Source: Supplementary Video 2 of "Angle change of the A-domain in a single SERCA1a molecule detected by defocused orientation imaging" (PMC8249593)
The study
The authors put the fluorophore ReAsH on the actuator (A) domain of rabbit SERCA1a (expressed in COS-1 cells), embed single pump molecules in lipid nanodiscs, fix these to Ni-NTA glass, and estimate fluorophore orientation from deliberately defocused images (isotropic TIRF microscopy). The shape of the blurred pattern reports the zenith angle θ; the direction it points reports the azimuth φ.

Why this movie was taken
It is a faster recording of one labelled molecule (tetracysteine-insertion mutant) with 100 µM ATP and 100 µM Ca2+, at 128 ms per frame for about 9 s. Upper left: the experimental image. Upper right: the pattern rendered from the estimated angles. Lower: θ (vertical) against φ (horizontal), 50-degree grid, relative angles; cross colour represents time, and the circled crosshair appears to mark the current frame. Angle estimation can fail in dim frames. The clock appears to be min:s. No spatial scale is given.

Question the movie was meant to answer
How does the fluorophore's orientation behave over time when ATP and Ca2+ are present?

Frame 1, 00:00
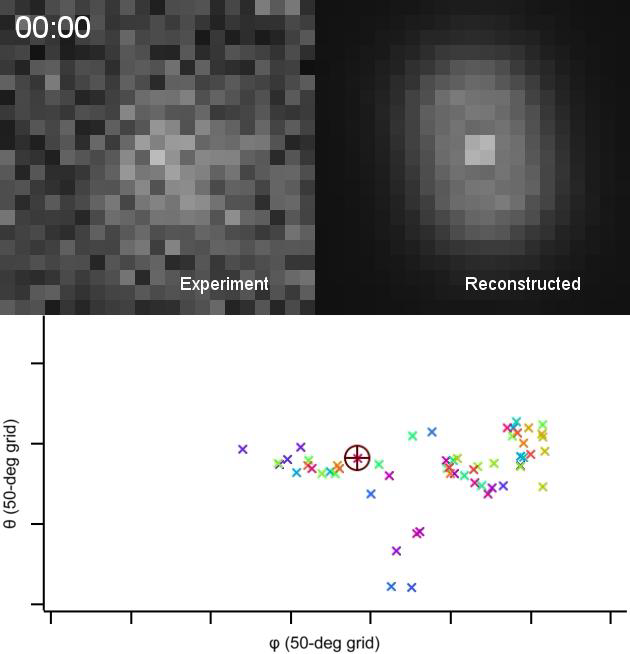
The system is one SERCA1a calcium pump. Its ten transmembrane helices hold two Ca2+ sites, and its cytoplasmic N, P and A domains bind ATP, accept its phosphate, and couple phosphorylation and dephosphorylation to the Ca2+ gates. In structures from other work the A domain turns by about 90 degrees from E1P to E2P, when Ca2+ is released to the luminal side (PMC8501872). ReAsH on the A domain should report that motion, provided the dye follows the domain and the nanodisc stays fixed. With ATP and saturating Ca2+, an active pump can cycle repeatedly, and the open nanodisc lets no Ca2+ gradient build up to stall it.

The dye is emitting now: a faint, noisy patch is fitted as a nearly symmetric, elongated ring with a bright centre. That is the pattern of a dipole lying almost parallel to the glass (plotted θ close to 90), with φ just beyond the lower-φ group of estimates. A dye dipole has no head or tail, so in this flat position φ values half a turn apart are almost the same orientation. The plot apparently already holds the whole recording. Its two loose groups span nearly 190 degrees in φ, so their outer ends may be neighbours. θ mostly stays within about 50, with a few low outliers, which hints at mainly azimuthal reorientation. Its order in time, and whether it reflects pumping, remain open.

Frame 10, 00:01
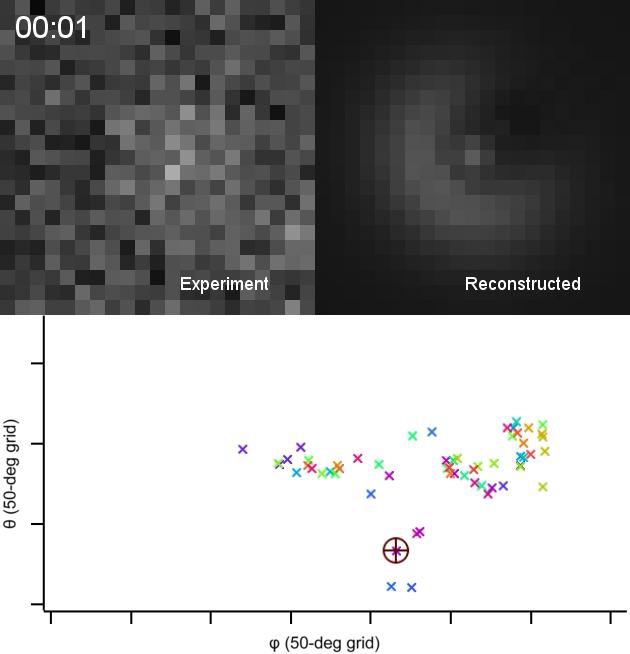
The A-domain dye reorients back and forth rather than turning steadily. It leaves its starting orientation at once, with φ rising by about 70 degrees within one exposure. It then dips to lower θ, returns to higher φ, passes back through intermediate φ, and dips again to almost exactly the same low-θ orientation. A further high-φ excursion follows, and θ is now low a third time. Successive fits can differ by about 70 degrees in φ and 40 in θ, so some changes finish within roughly one 128 ms exposure.

Near-repeats suggest preferred orientations, as expected if the A domain tilts and turns between E1- and E2-like arrangements, probably driven by ATP. Dye wobble, nanodisc rocking or thermal domain motion could also do this, and no state can be assigned. I earlier called the motion mainly azimuthal; the first two θ dips, which fit their images acceptably, show that tilt can change too. The current dip is weaker evidence: the emission is dim, and an untilted ring would match the raw image better than the fitted crescent.

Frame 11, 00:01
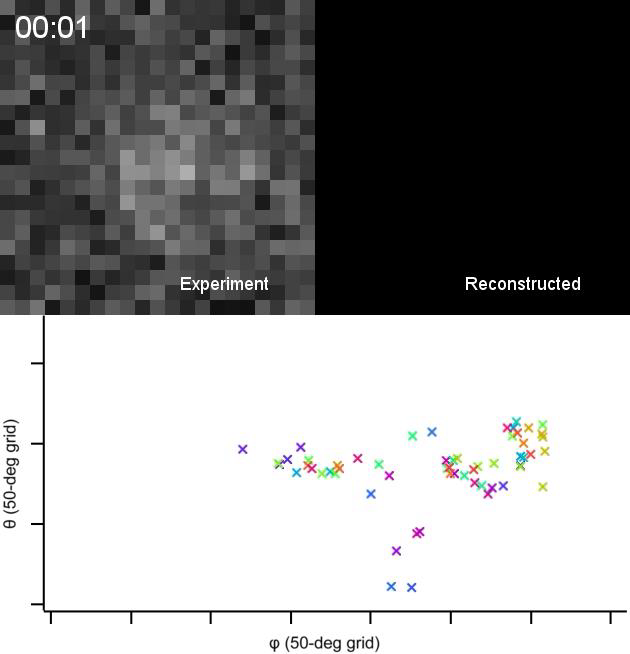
The pump's orientation is unknown at this moment. The reconstruction is blank and no estimate is marked, so this is a gap in the readout and not evidence that the A domain stopped or took up a new state. The ReAsH has not gone dark: it is clearly brighter than in the last fitted frame, and about as bright as in the two earlier frames that gave low-θ fits. If the plot does hold the whole recording, estimates still to come also argue against permanent bleaching.

Too few photons is therefore a poor explanation by itself. The patch is still stretched along one direction, so noise may simply have defeated the fit. A domain or dye that turned within the 128 ms could also blend two patterns into one that fits neither, but this frame cannot separate these. Any dwell or step spanning the gap cannot be timed, and the dim low-θ fit just before it gains no support.

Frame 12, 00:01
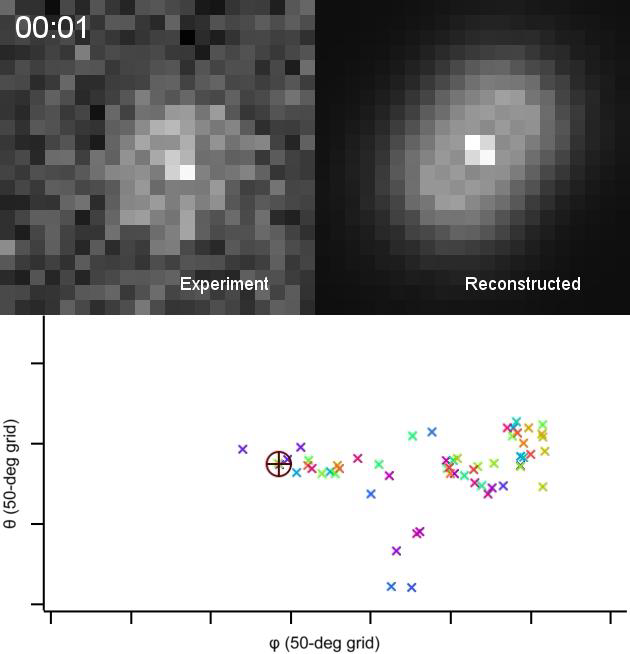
The pump's A-domain dye is readable again in a new orientation, well inside the lower-φ group rather than just beyond it. From the last dim fit, φ has fallen by roughly 70 degrees and θ has risen by about 50, back to nearly parallel with the glass. The raw image, bright-centred inside a broad halo stretched along the fitted axis, supports this fit well, and the strong ReAsH emission rules out bleaching.

The A domain may have swung between arrangements while unreadable. Purified rabbit SERCA hydrolyses about 3 ATP per second at 37 °C (from the specific activity in PMC10608927), so a step within this quarter second is plausible for a working pump, though the temperature here is not given. Its path and speed are lost, and its size depends on that weak low-θ fit. Against the starting orientation, the shift is mostly in φ, about 50 degrees. Dye or nanodisc reorientation could produce the same shift, so no E1 or E2 state can be assigned.

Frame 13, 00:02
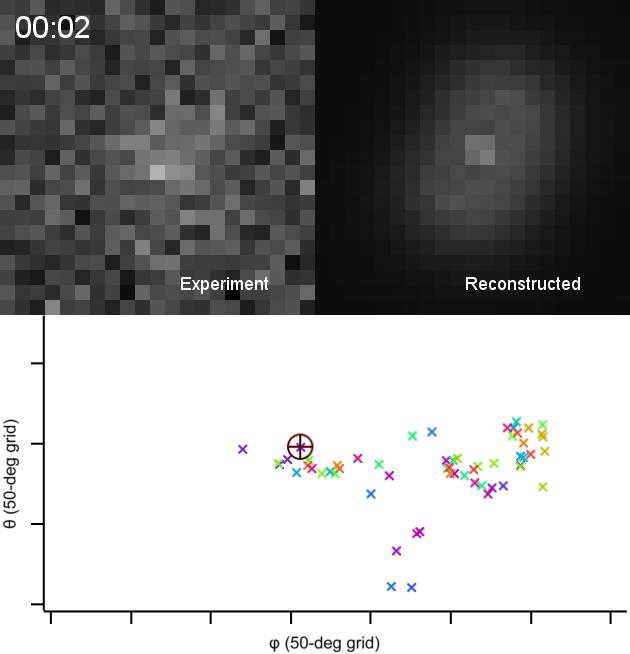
The pump's A domain shows no clear further swing: the ReAsH dye remains in the lower-φ group. Both angles rise only about 10 to 15 degrees, which is small beside the earlier jumps and could be fit error from this weak, grainy pattern, or slight dye or domain wobble. The reconstruction keeps much the same elongated ring. The pump may be lingering in one arrangement, perhaps at a slow step of its cycle, but two similar readings cannot exclude a quick excursion and return between them, or tell us which state this is.

The dye has dimmed to less than half with almost no change in orientation, so the loss of light probably reflects ReAsH photophysics, such as blinking during part of the exposure, more than A-domain movement. This dim frame still gives a dye nearly parallel to the glass, so dimness alone does not force a low-θ fit.

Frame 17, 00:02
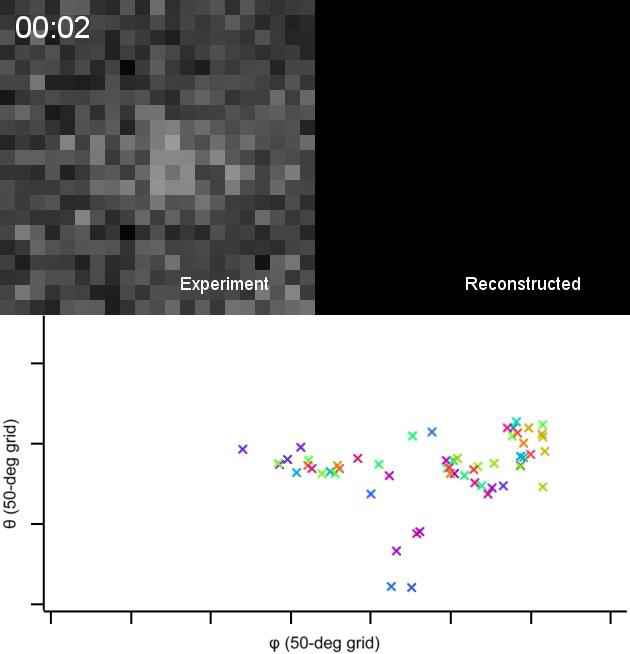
The pump's A-domain dye first wobbles within the lower-φ group, then may turn again just before orientation is lost. φ falls by about 35 degrees and mostly recovers one exposure later with θ almost steady. ReAsH emits well in both fits and the raw patches follow both fitted axes, so this is probably real motion, fast compared with the slow steps of the cycle: perhaps thermal A-domain or dye rocking around one arrangement.

The next fit lies roughly 135 degrees higher in φ and about 15 lower in θ. For a dipole with no head or tail, lying nearly parallel to the glass, that is a turn of only about 45 degrees the short way, as the reconstructed ring's axis shows, and not the largest so far. A cycling pump could swing its A domain that far in one exposure, but this fit is very dim and its raw image allows a wide range of axes. Large φ jumps also do not by themselves separate two domain arrangements.

ReAsH still emits weakly in the current unfitted frame, so blinking, not bleaching, remains likeliest.

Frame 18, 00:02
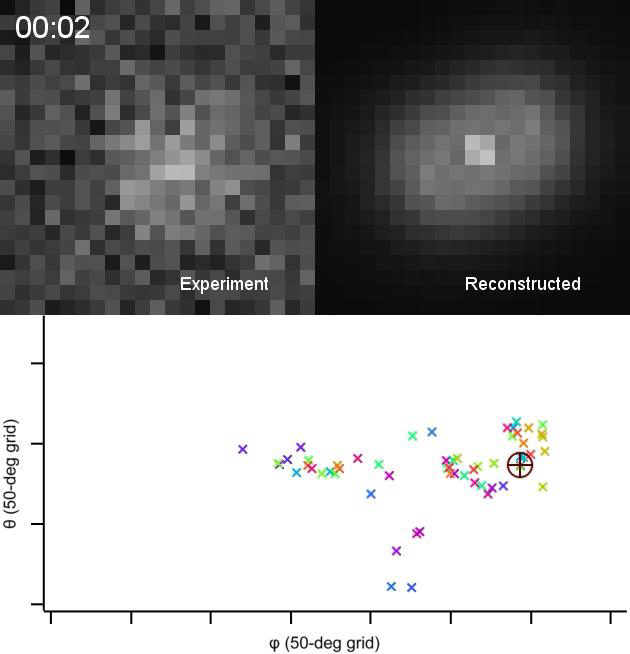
The pump's A-domain dye is readable again, now in the higher-φ group. Its φ is only about 10 degrees above the last dim fit and its θ about 13 degrees above, so the arrangement reached before the gap was probably real. ReAsH has recovered enough to show a broad, tilted halo around a bright centre, much as the fitted ring predicts. I discounted that fit mainly for its dimness, and it now deserves more weight.

The turn itself is modest. Although φ reads almost 150 degrees above the last bright fit, the dipole's axis differs from it by only about 35 degrees, because half-turned orientations nearly coincide when the dye lies parallel to the glass. The A domain may have moved to a neighbouring arrangement, as expected if the pump passes between states, although it could have moved and returned while unreadable. Thermal domain or nanodisc motion is also possible. The recovery in light fits blinking and excludes bleaching, but identifies no enzymatic step.

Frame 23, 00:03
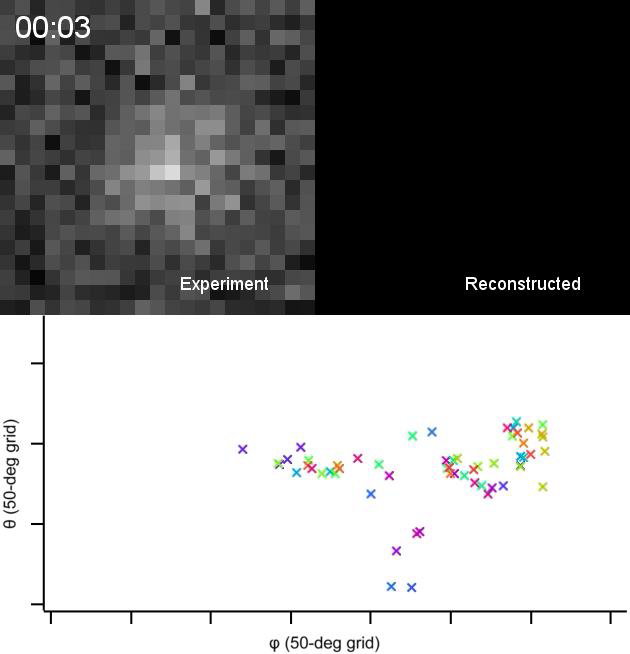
The pump's A-domain dye does not settle in the higher-φ arrangement as I suggested. Over about half a second the fits fall steeply in θ, recover, fall again, then rise to an orientation about 55 degrees lower in φ and 20 higher in θ than before. An A domain moving repeatedly between orientations could do this, but such fast reversals look more like thermal domain, dye or nanodisc rocking than full pump cycles.

The two low-θ fits are probably wrong. They predict a near-symmetric ring with a dark centre, as for a dye close to the optical axis, whereas ReAsH shows a bright centre in both raw images, which match a dye lying nearly parallel to the glass far better. Some azimuthal turning is still likely, because the raw patch changes its direction of stretch between them. The net shift is not secure either, since the final raw image also allows an axis close to where the dye began.

ReAsH is now at least as bright as in those fits, yet orientation is lost, so dimness does not explain every gap. Perhaps the dye turned during the exposure and blended patterns, or noise defeated the fit.

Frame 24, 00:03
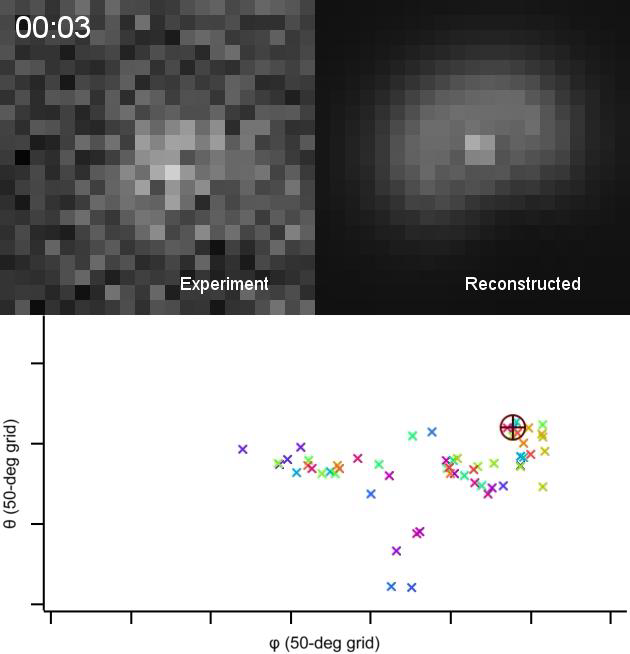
The pump's A-domain dye is readable again in the higher-φ group, so any shift to lower φ before the gap was an excursion, not a lasting change of arrangement. From the last fit, φ rises by about 50 degrees with almost no change in θ. Relative to its first arrival here before the low-θ fits, φ is within about 5 degrees but θ is over 20 higher, so the dye revisits the region without repeating one exact orientation.

The A domain may hover around a preferred arrangement in one pump state, or have moved away and back during part of a cycle; thermal dye or nanodisc motion would look similar. The fitted pattern is now clearly one-sided, a crescent around a bright centre, and ReAsH's raw patch is lopsided in the same direction and stretched along the same axis. Both the azimuth and the side of the tilt are therefore better supported here. The unfitted frame was, if anything, brighter than this one, so dimness did not cause that gap.

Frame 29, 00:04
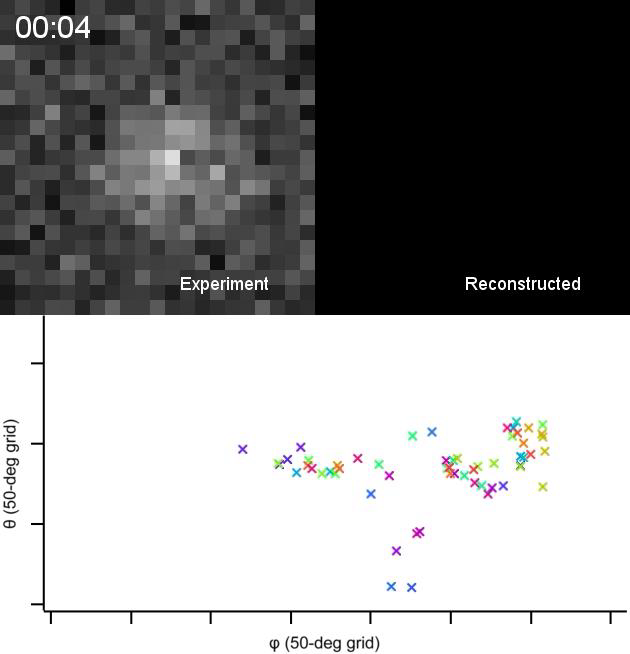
The pump's A-domain dye makes a reversible excursion and returns to the orientation it left. From the higher-φ group, θ first eases down by almost 20 degrees with little φ change. φ then reads about 140 degrees lower within one exposure, stays in the lower-φ group for two fits roughly 20 degrees apart, and climbs back about 120 degrees to within a few degrees of where it left. ReAsH stays readable throughout, so this round trip does not rest on bridging a gap.

The real turn is smaller than φ suggests, because the dye lies nearly parallel to the glass and its dipole has no head or tail. The short way, the axis turns about 40 degrees out, 20 further, and 60 back, and the raw patches turn with it. That near-exact return supports the A domain moving between two arrangements, such as E1-like and E2-like poses, with a stay of about a quarter second that could suit one step of a pump cycle. Thermal rocking could do the same.

Orientation is now lost although ReAsH emits clearly. Its patch still stretches along one direction, so noise may have defeated the fit; a turn mid-exposure is also possible.

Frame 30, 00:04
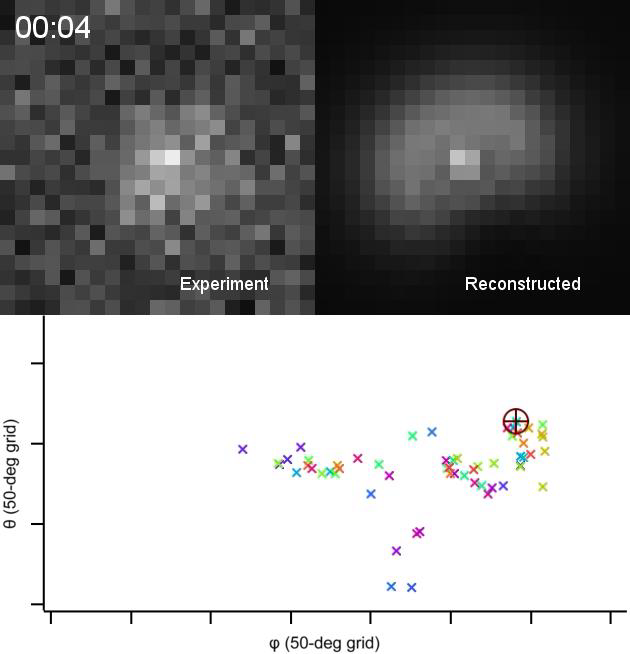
The pump's A-domain dye is still in the higher-φ group after the gap, perhaps with a different tilt. From the last fit, θ rises by about 20 degrees while φ changes by only a few, which would largely reverse the easing in θ before the round trip. The azimuth is believable, because the raw patch is stretched broadly as the fit predicts. The A domain has therefore probably kept, or returned to, much the same heading, but no E1 or E2 step can be assigned.

The tilt is much less secure. The fit is a one-sided crescent around a bright centre, yet ReAsH's raw patch matches an untilted, symmetric ring at least as well. The 20-degree change could therefore be fit error, as well as a lean of the domain, dye wobble or nanodisc rocking. I suggested a mid-exposure turn for the gap; with φ so little changed and brightness similar, noise defeating the fit is at least as plausible, though a brief excursion could have been missed.

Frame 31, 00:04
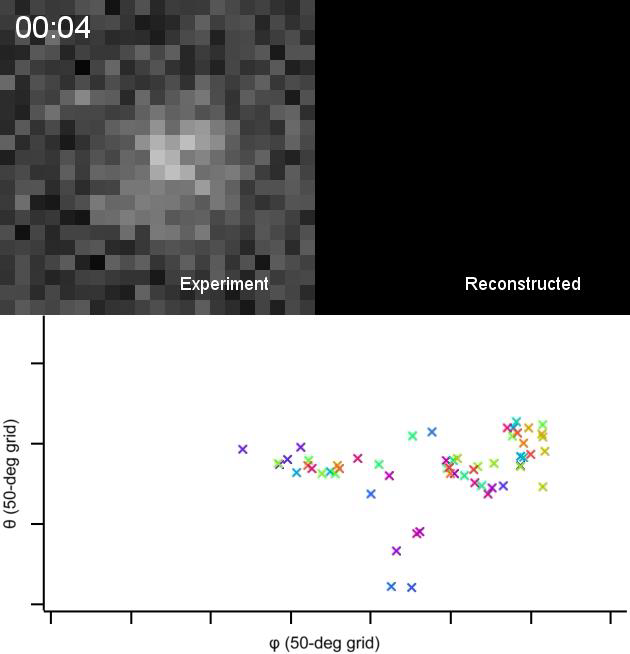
The pump's A-domain orientation is lost again, straight after the high-θ fit in the higher-φ group, so whether the A domain stayed there or swung away cannot be read. ReAsH is still emitting well: its raw patch keeps a bright centre and a broad halo at least as clear as in the fitted frame, so neither bleaching nor a long dark blink explains this gap.

The halo now also seems to fill in on the side that was weak before. That could mean the dye has turned, or that it turned during the 128 ms exposure and blended two patterns, as a mobile A domain might do. Pixel noise could look the same, so this is only a hint. Two gaps close together while the dye is bright make photon shortage a poor general explanation for lost orientations. They also limit how precisely any stay in this arrangement, and so any pump-cycle step, can be timed.

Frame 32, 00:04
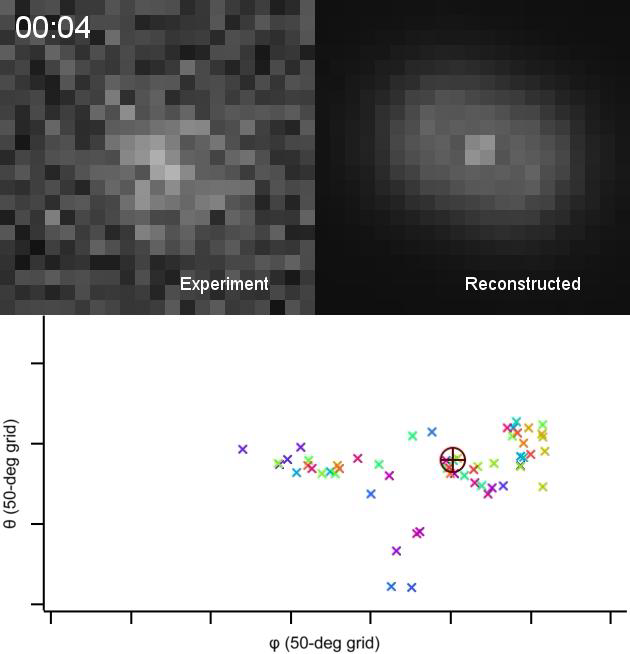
The pump's A-domain dye has left its high-θ arrangement and become readable at the inner, lower-φ edge of the higher-φ group. Across the one-frame gap, φ falls by about 40 degrees and θ by nearly 25, and the fit changes from a one-sided crescent to an almost symmetric, elongated ring. ReAsH's raw patch is stretched along roughly the same diagonal, which supports the new orientation. It also strengthens the hint that the dye was turning during the unfitted frame, although noise could still explain that failure.

This orientation lies among a tight knot of other estimates, so the dye probably favours it. My two-group description now looks too simple, since the higher-φ group seems to contain at least two preferred orientations. The A domain might pause in intermediate poses between E1- and E2-like arrangements, but dye or nanodisc reorientation could also produce such clusters. The nearly symmetric ring leaves a half-turn error in φ possible, and one fit gives no dwell time.

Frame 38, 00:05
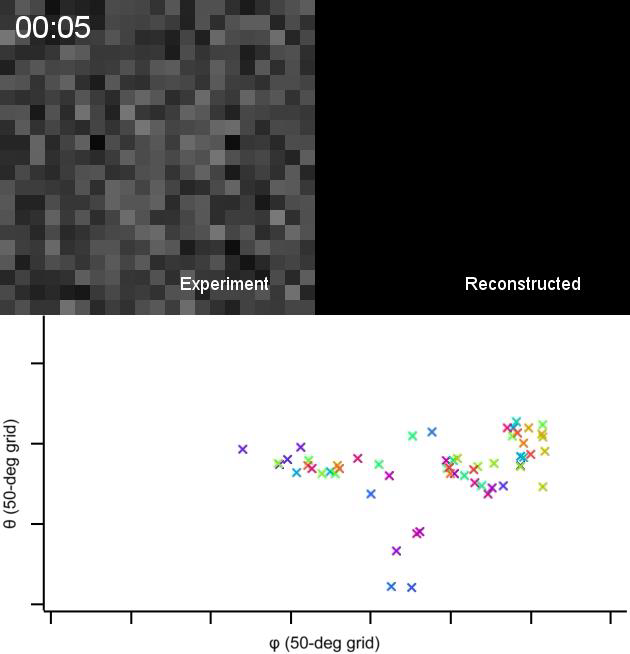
The pump's A-domain dye makes another reversible swing, this time through orientations between the two main groups, and is then lost as it dims. From the inner edge of the higher-φ group, it first shifts mildly to higher φ and lower θ. Over about three exposures φ then falls some 65 degrees, with θ rising and dropping back. It recovers over 40 degrees in one exposure, ending within about 5 degrees of its start in both angles.

ReAsH is bright for most of the swing, and the fitted ring's long axis turns by about as much as φ, so no half-turn error is needed. The exact return strengthens this as a preferred orientation. The A domain may have started towards another pose and fallen back, which suits thermal motion at least as well as a completed pump cycle. Dye or nanodisc rocking remains possible.

ReAsH faded in the last fit and now has no distinct patch, the darkest gap so far. This one is plausibly photon shortage, probably a blink, though this frame alone cannot exclude bleaching.

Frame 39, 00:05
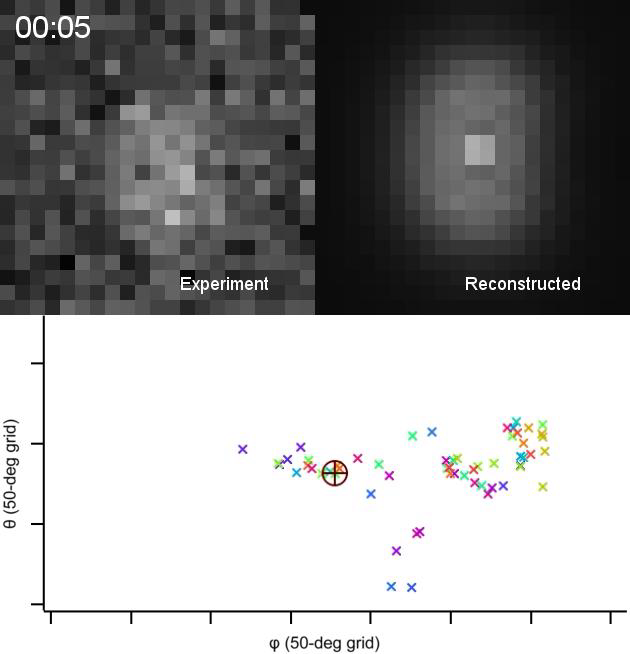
The pump's A-domain dye is emitting again and has crossed to the lower-φ group while it was dark. Relative to the last fit at the inner edge of the higher-φ group, φ has fallen by nearly 70 degrees while θ stays within about 5. ReAsH's raw patch is again distinct and stretched along much the same axis as the fitted ring, which supports the new orientation. A half-turn error would not make this step smaller. Recovery of the light excludes bleaching, so the dark gap was probably a blink.

The dye has landed among several other estimates, so it favours this region too. After the earlier swing that fell back, the A domain may now have gone over to its other preferred arrangement, as a cycling pump should do repeatedly. Thermal hopping or dye reorientation would look the same. The path was unseen, and a single fit gives no dwell time or E1/E2 assignment.

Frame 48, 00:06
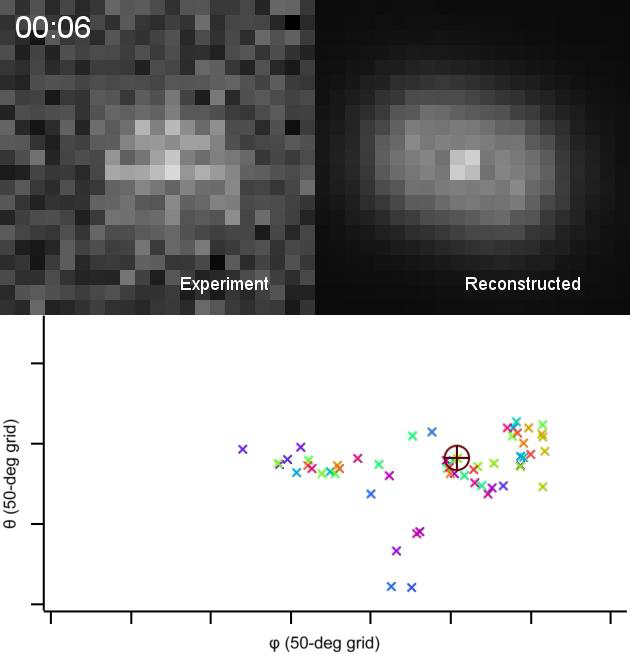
The pump's A-domain dye makes a round trip from the lower-φ group, then crosses back to the inner edge of the higher-φ group. It first stays in the lower-φ group for one more fit. φ then reads nearly 150 degrees higher and θ over 20 higher within one exposure, holds near there for two fits, and returns within one exposure to about 8 degrees of where it left. After another 30-degree slip to lower φ, it climbs about 125 degrees in one exposure and some 25 more over the next two, before falling 40 to the current knot of estimates. ReAsH is readable in every frame.

Repeated visits support preferred orientations with fast transitions, and a round trip of about 0.4 seconds could fit one ATP-driven cycle; thermal hopping, dye or nanodisc rocking could too.

These crossings are smaller than φ suggests, because half-turned orientations of the dipole nearly coincide here. The short way, its axis turns about 40 degrees out, 60 back and 55 in the later crossing. The changes are still real, since the raw patches change their direction of stretch, and the first crescent-shaped fit has a clear matching raw deficit. A-domain turns of this size fit comfortably within the roughly 90 degrees between E1P and E2P structures (PMC8501872).

